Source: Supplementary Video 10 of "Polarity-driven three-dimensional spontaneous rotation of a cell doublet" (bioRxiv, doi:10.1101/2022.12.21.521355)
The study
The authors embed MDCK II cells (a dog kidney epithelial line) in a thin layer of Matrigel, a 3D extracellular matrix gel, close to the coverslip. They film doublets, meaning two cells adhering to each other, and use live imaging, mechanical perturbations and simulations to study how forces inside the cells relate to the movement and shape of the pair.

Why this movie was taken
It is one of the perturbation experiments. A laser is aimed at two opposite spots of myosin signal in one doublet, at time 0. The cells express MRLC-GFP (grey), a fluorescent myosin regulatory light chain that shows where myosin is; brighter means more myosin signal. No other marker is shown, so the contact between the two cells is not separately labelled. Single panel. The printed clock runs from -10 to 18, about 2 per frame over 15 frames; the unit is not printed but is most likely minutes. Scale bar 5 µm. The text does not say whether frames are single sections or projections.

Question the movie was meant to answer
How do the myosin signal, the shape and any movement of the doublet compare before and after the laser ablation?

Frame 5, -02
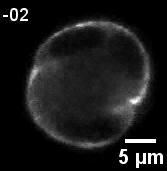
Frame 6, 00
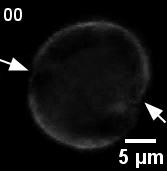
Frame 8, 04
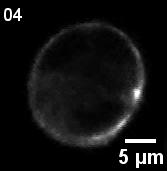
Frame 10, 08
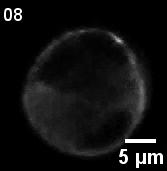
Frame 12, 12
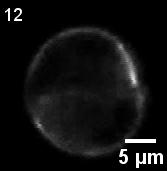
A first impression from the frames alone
Rotation restarts in its original direction, and each cell's dim front zone outlasts the lost myosin poles. Seen: the pair turns anticlockwise before the laser, stops by about clock 06-10, then turns anticlockwise again from 12, with MRLC-GFP back near the presumed original rears. A dim cytoplasmic zone lies near each cell's presumed front before ablation. In the lower cell it can still be followed near the front at 02-12, when no stable myosin polarity exists. Similar front zones appear in both cells at 14-18. Inference: the front-rear axis may be stored outside the ablated myosin (nucleus or organelle position, Rac-driven front, adhesions, contact) and direct where myosin rebuilds. One pair choosing the same direction could be chance.

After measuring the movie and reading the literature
Cell pair resumes turning the same way
In the one cell pair filmed, a laser hit on two bright myosin spots slowed the spinning almost to a stop before it resumed in the same direction; one of the two spots was back by the next frame, and the dark areas proposed as a 'front memory' did not mark the front consistently.

What cannot be tested comes first: one ablated pair is shown, so whether direction is kept more often than chance is unknown, and no cause is demonstrated.

The first reader saw a pair of MDCK cells pause after a laser hit on its two myosin spots and restart in the old direction, with a dim zone at each cell's front, and proposed that direction is stored outside myosin.

The motion is real in 1 of 1 pair. It turns about 72° anticlockwise in the 8 minutes before ablation, 12-24° between 00 and 10, and about 60° in the last 8 minutes. It is nearly still at 06-10, with no sustained reversal.

The dim zones are real but do not mark fronts consistently. The lower cell's zone lies in its leading half in 8 of 8 frames, as the reader said. The upper cell has one zone in each half (leading 8 of 8, trailing 7 of 7). In the one other measurable pair, which turns clockwise, 8 zone-positions are leading and 17 trailing over eight sampled frames. Nuclei or vacuoles excluding MRLC-GFP are the simplest inference; no marker shows it.

The statement that stable myosin polarity was missing from 02 to 12 is half right. The right pole is gone at 00, but a peak lies within 6° of its carried position at 02-08 and 12. The left pole is weak at 02 and absent at 04-06, and at 10 neither site has a strong peak. The upper cell's cortex is rear-biased in 15 of 15 frames. The lower cell's is biased to its front during arrest, and the joint index is not significant. A whole-pair dimming at 00 prevents absolute comparison.

My preferred account, at about 50%, is brief, unequal loss of myosin plus slow relaxation of the bent contact, followed by rebuilding. The authors' simulation turns slightly further the same way and its contact flattens when tension modulation is removed, but it never restarts, so rebuilding must do the rest. Stored non-myosin polarity, contact-shape memory and a chance match all remain open.

The preprint reports the arrest and restart, and Fig. 5e plots the signed turns for this pair; direction is not discussed in the passages read. Blebbistatin washout gives no usable second case. In RPE1 cells the initial Nucleus-Golgi axis did not predict escape direction, a caution against taking organelle position as a cause. What this check adds is small: one pole returned early, and the dim zones are poor evidence for memory.

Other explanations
1. Front-rear axis stored outside myosin (organelles, Rac, adhesions): about 20%. For: direction kept although the cortex lacks a strong pole at 10; lower cell's zone is in its leading half in 8 of 8 frames. Against: the upper cell also has a trailing-half zone in 7 of 7 frames; in SV12 (clockwise), over 8 sampled frames, 8 zone-positions are in the leading half and 17 in the trailing half (contact ends from outline notches, the same zones counted repeatedly in one pair, so descriptive only). Adhesions, Rac and centrosomes are not imaged in this movie.
2. Contact shape itself stores the direction and seeds myosin: about 15%, and may overlap with the best account. For: the Discussion offers feedback between interface deformation and clusters. Against: the contact is unlabelled here; the paper calls it flattened.
3. Fresh choice that happened to match: about 15%. With n = 1 a 50:50 choice predicts this outcome half the time. For: rotation is close to still at 06-10 and strong myosin is absent at 10. Against: no reversal is seen.
4. Dim zones as focus effects: unlikely; they keep their places relative to one another over 15 frames.

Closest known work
Nearest: the source preprint 10.1101/2022.12.21.521355 (passages and Fig. 5 opened). Same pair, arrest, restart and signed rotation; it does not discuss direction or dim zones. Left as new: only the frame-by-frame tracking (early return of one pole, and dim zones not specific to the front).
PMC8963884 (opened; RPE1 cells in 2D): internal organisation supports persistence, but the initial Nucleus-Golgi axis did not predict escape direction (36 cells). Same question; no doublets or myosin ablation.
PMC12424739 (opened in part; Drosophila egg chamber): motion and Fat2 polarity reinforce each other, and direction then persists. Related feedback; different tissue.
PMC8595366 (search abstract only): strongly polarised neutrophil-like rear resists new input through myosin II.
PMC5720821 (search abstract only): actomyosin symmetry breaking precedes follicle rotation.

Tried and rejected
Front/rear inner intensity as a front marker: inconsistent. Summed cortical polarity index: not significant. Carried-site test of the poles: works for the right pole, fails for the left at 04-06 and for both at 10. First cortical kymograph discarded: scale bar contaminates near 300°; masked from clock 02 on in checks. SV9 as a second restart: ambiguous. SV2 and SV7: too small, projected or turning out of plane to score. Literature searches in checks found no paper on ablation of rotating doublets; the index covers only open papers.

